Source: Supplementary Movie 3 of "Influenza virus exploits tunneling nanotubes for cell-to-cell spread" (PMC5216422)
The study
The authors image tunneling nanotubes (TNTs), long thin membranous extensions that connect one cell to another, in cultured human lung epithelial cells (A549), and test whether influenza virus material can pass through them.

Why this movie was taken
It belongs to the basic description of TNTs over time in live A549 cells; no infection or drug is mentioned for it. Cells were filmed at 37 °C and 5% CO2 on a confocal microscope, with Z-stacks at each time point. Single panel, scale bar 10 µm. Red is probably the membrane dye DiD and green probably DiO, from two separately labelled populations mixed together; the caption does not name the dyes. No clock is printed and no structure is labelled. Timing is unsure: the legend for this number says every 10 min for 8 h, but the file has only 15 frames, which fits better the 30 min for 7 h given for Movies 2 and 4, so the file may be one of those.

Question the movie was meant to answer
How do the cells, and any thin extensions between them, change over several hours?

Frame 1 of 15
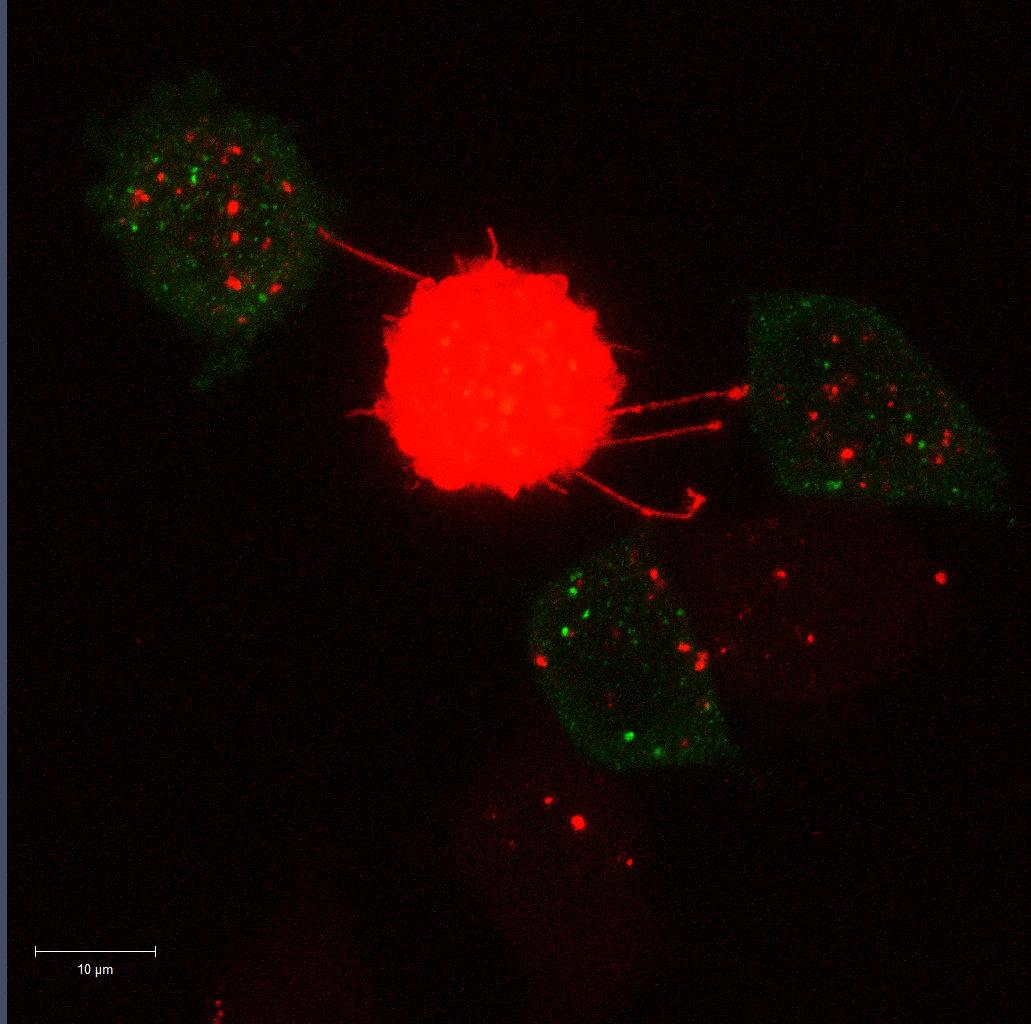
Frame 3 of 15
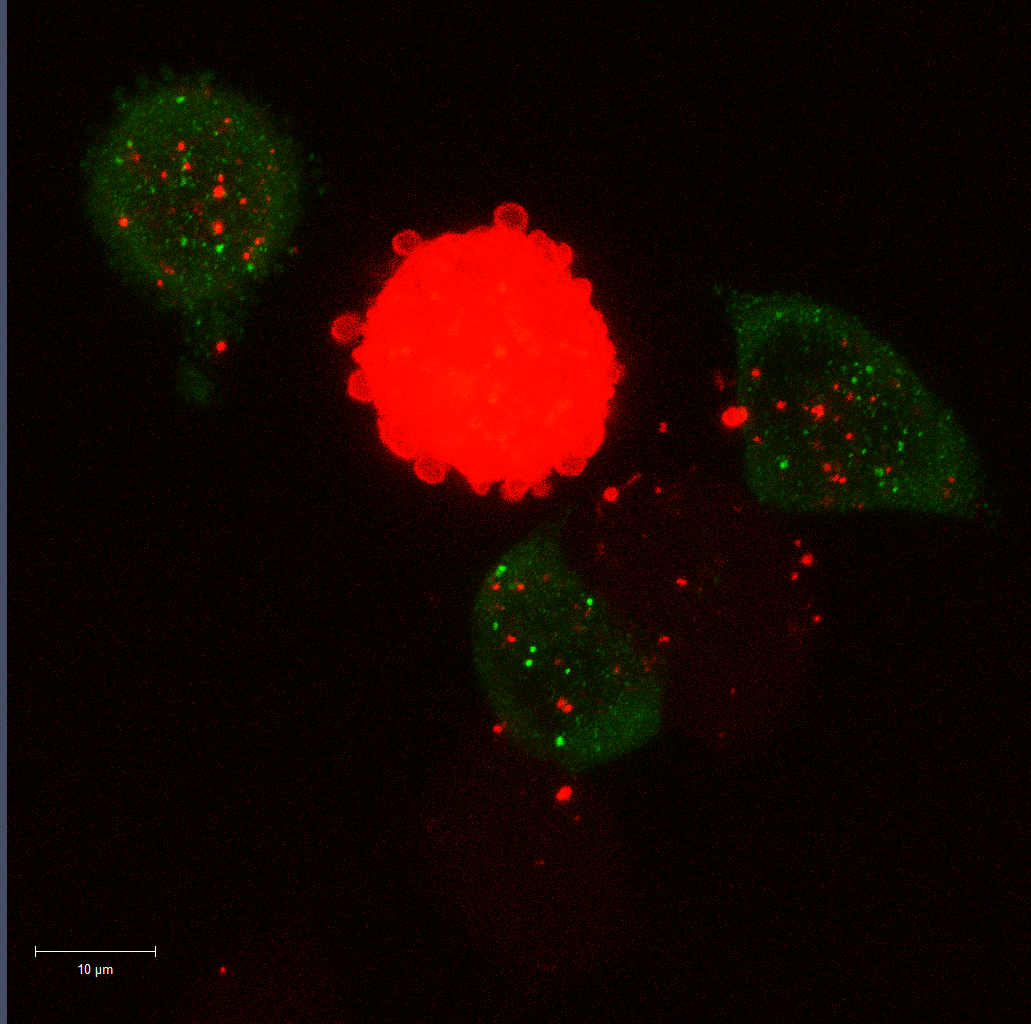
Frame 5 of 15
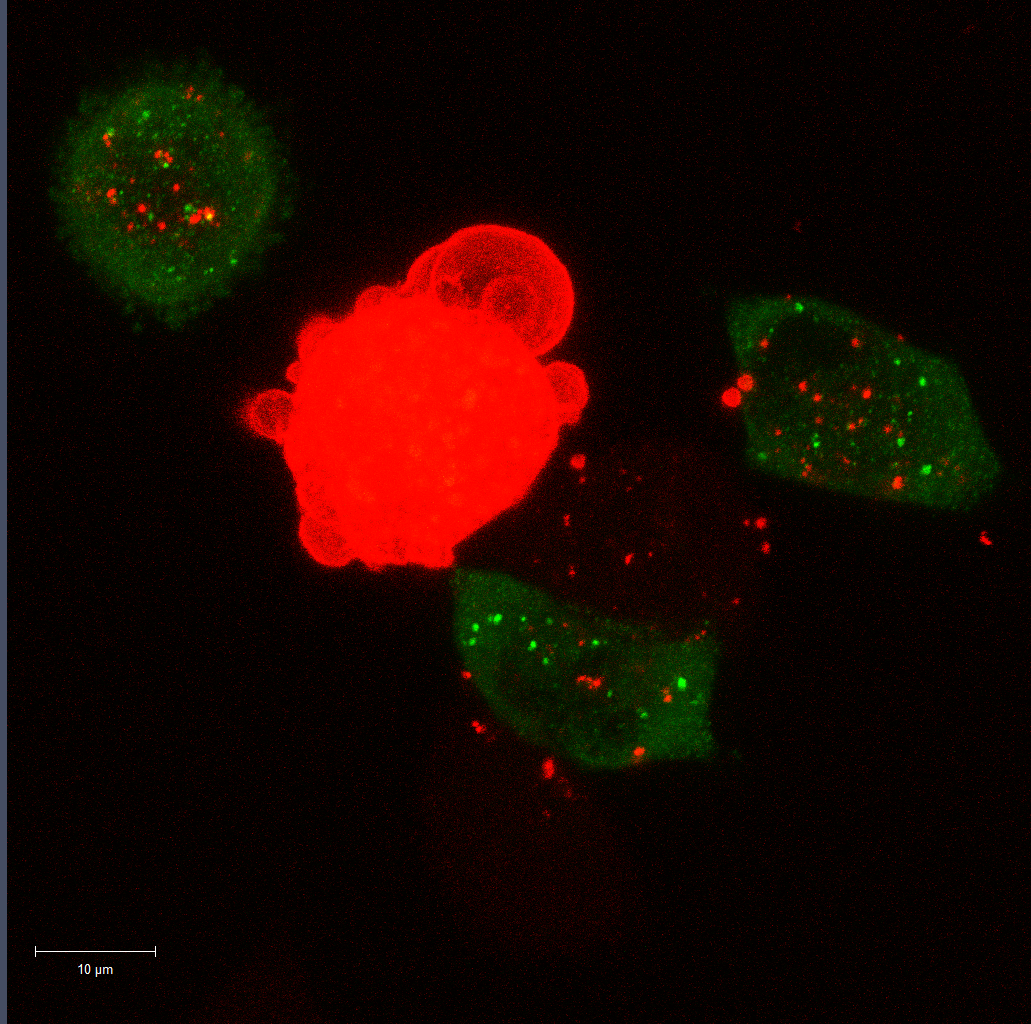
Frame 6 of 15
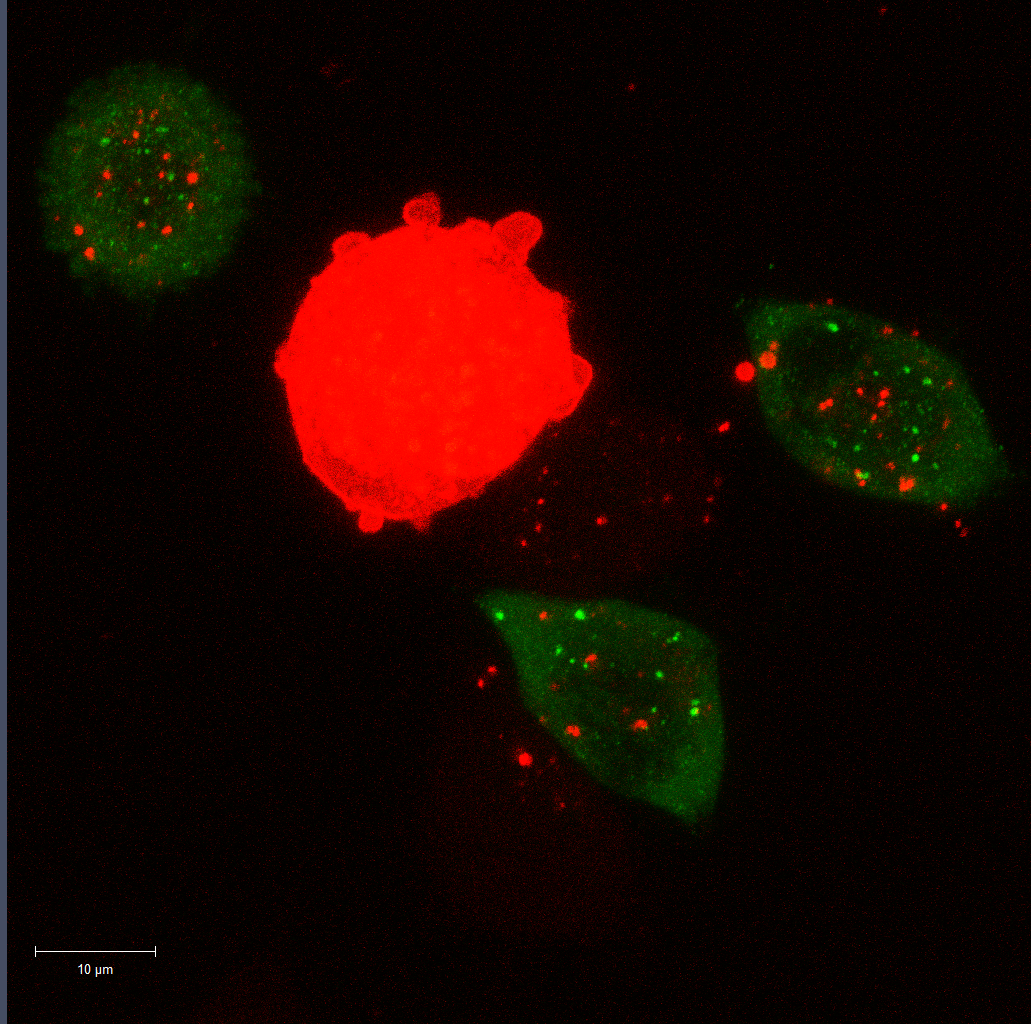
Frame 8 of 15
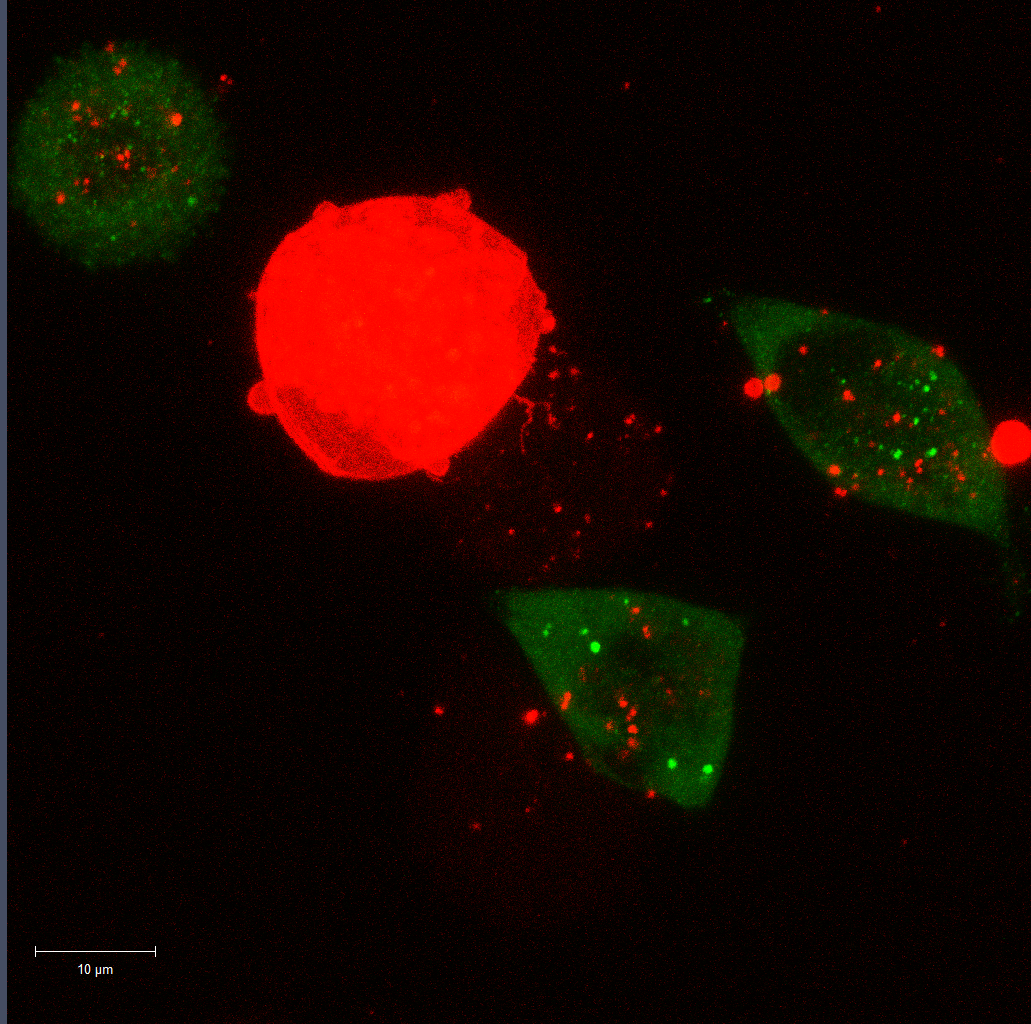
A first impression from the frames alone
Long processes are missing while the cell is covered in small blebs and reappear as blebbing subsides. In frame 1 the DiD cell has spikes and several long processes on opposite sides. By frame 2 one side still has spikes while the other has blebs, and by frame 3 blebs have replaced the spikes and every visible long link is gone. No long thread is seen in frames 3-8. The next thread appears in frames 9-10, as small blebs disappear, and another in frame 15, when the edge is almost bleb-free. Losing links on both sides within one or two frames suggests a change across the whole cell rather than independent breakage. In other cells, high myosin contractility and weak membrane-cortex attachment favour blebs over actin-based protrusions. I infer that cortical state may decide whether a cell can keep nanotube-like processes. The match is imperfect: frames 11-14 have few blebs and no visible thread, and this is one cell.

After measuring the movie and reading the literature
A blebbing, ballooning cell loses its long threads
In one heavily dyed lung cell, spikes and long threads vanished as it blebbed and swelled, but one of two later thread episodes came while it was still ballooned, so the movie shows the loss and not what controls the threads.

What could not be tested comes first: cause. There is one blebbing DiD cell, no independent repeat, no viability marker, no dose control and no cortical label. The one available test, association over time, did not convincingly support the claim.

The loss is real. In frame 1 the cell has spikes and three long processes on two sides. In frame 2 the left one is gone, two on the right are stubs and one is still long. By frame 3 all are gone, short spikes included, and blebs cover the surface. No thread is detected in 0 of 6 small-bleb frames, 3-8, although the detector finds the visible threads elsewhere and recovers synthetic ones of 20 grey levels. Out-of-stack threads remain possible.

The recovery is not as described. Blebbing turns into ballooning before it ends: by frames 9-12 a thin-walled balloon surrounds a bright core. Of two later thread episodes, one accompanies the balloon and one a nearly smooth edge. Threads appear in 2 of 4 balloon frames and 1 of 3 smooth frames. Bleb number and roughness do not track threads convincingly. A post hoc count, 0 of 6 against 5 of 9, gives p = 0.04, but 0.12 against later frames only, with non-independent frames.

Several results go against a cell-wide switch. Fine branched processes lie beside the cell from frame 8 while blebs remain. A bumpy green neighbour has three detected processes in frame 10, when the DiD cell also has its thread. In Movie 4 a thread breaks with no visible blebbing.

The best reading is that a stressed or damaged cell lost its processes as blebbing began. It is by far the most heavily dyed, and none of the three green cells seen balloons, but it later narrows and bears a thread, so death is not shown. Simple breakage fits the stubs but not the lost free spikes. A cortical switch remains possible. At 30 min per frame, order cannot be read.

Supplementary Fig 5b prints this cell at 0 and 4.5 h, under a legend that speaks of a continuous connection. The movie shows six frames between them without a detectable thread, consistent with the Movie 2 legend's 'new' TNTs.

The general idea is largely known: ROCK inhibition raises TNTs in A549 cells, and weak membrane attachment favours blebs over filopodia. What remains is one coincident time course, worth a many-cell test.

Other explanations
1. Reversible cortical switch as sole cause (the reader's idea), about 20%. For: loss on two sides with spikes replaced by blebs; 0 of 6 small-bleb frames have a thread; bleb-filopodium trade-off in zebrafish. Against: 1 of 2 later episodes is on a balloon; frames 11-14 have no thread; the association is weak; a bumpy green neighbour has processes in frame 10. Cortex, myosin and attachment were not imaged. It overlaps with the best reading, since damage can act through the cortex.
2. Independent breakage or laser rupture, blebbing coincidental, about 25%. For: stubs and beads in frame 2; Movie 4 rupture without visible blebs. Against: the short unattached spikes also vanish by frame 3.
3. Threads out of stack or too dim in all of frames 3-8, about 5%. In-plane threads of 20 grey levels or more are excluded; out-of-stack ones cannot be tested on projections.
Order is unresolved: frame 2 already shows both, and the Movie 2 legend gives 30 min per frame.

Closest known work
Nearest: PMC10427768 (opened by passages). In A549 cells the ROCK inhibitor Y27632 increased the percentage, number and length of HGF-induced TNTs. Same cell line and predicted direction; differs in using drug-treated populations, and no returned passage scores blebs.
PMC2994655 (opened by passages): weaker membrane-cortex attachment or raised cortex tension gives more blebs at the expense of filopodia and lamellipodia in zebrafish. Same trade-off; not TNTs.
PMC11426248 (opened by passages): Y-27632 increases nanotubes in ARPE19 cells; no match for 'bleb'.
PMC13237313 (opened by passages): TNT review; ROCK listed as a negative regulator, cortex discussed, no returned passage on blebbing.
PMC6627088 (opened by passages): 'blebs' there travel along nanotubes, a different matter.
PMC8293990 (search result only, not opened): swelling and blebbing in pyroptotic astrocytes.
Left as new: one time course in which bleb onset and loss of links coincide in a single A549 cell. The search was short.

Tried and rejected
Movie 2 as a repeat: rejected, same recording. Anticorrelation: not convincing; the only nominally favourable result is the post hoc Fisher count, p = 0.04. Missed threads: excluded in plane down to 20 grey levels. Global red fading: mean red stays at 22-28 and background at 4-6. Green-channel thread count in neighbours: detector misses faint processes, so its zeros are weak, and its first 8 frames also include a scale-bar-sized or border object that is not a cell. The automatic bleb count cannot separate spikes from blebs in frame 1 or the fringe in frames 11-12. Body intensity is saturated and was used only to rank dye load.

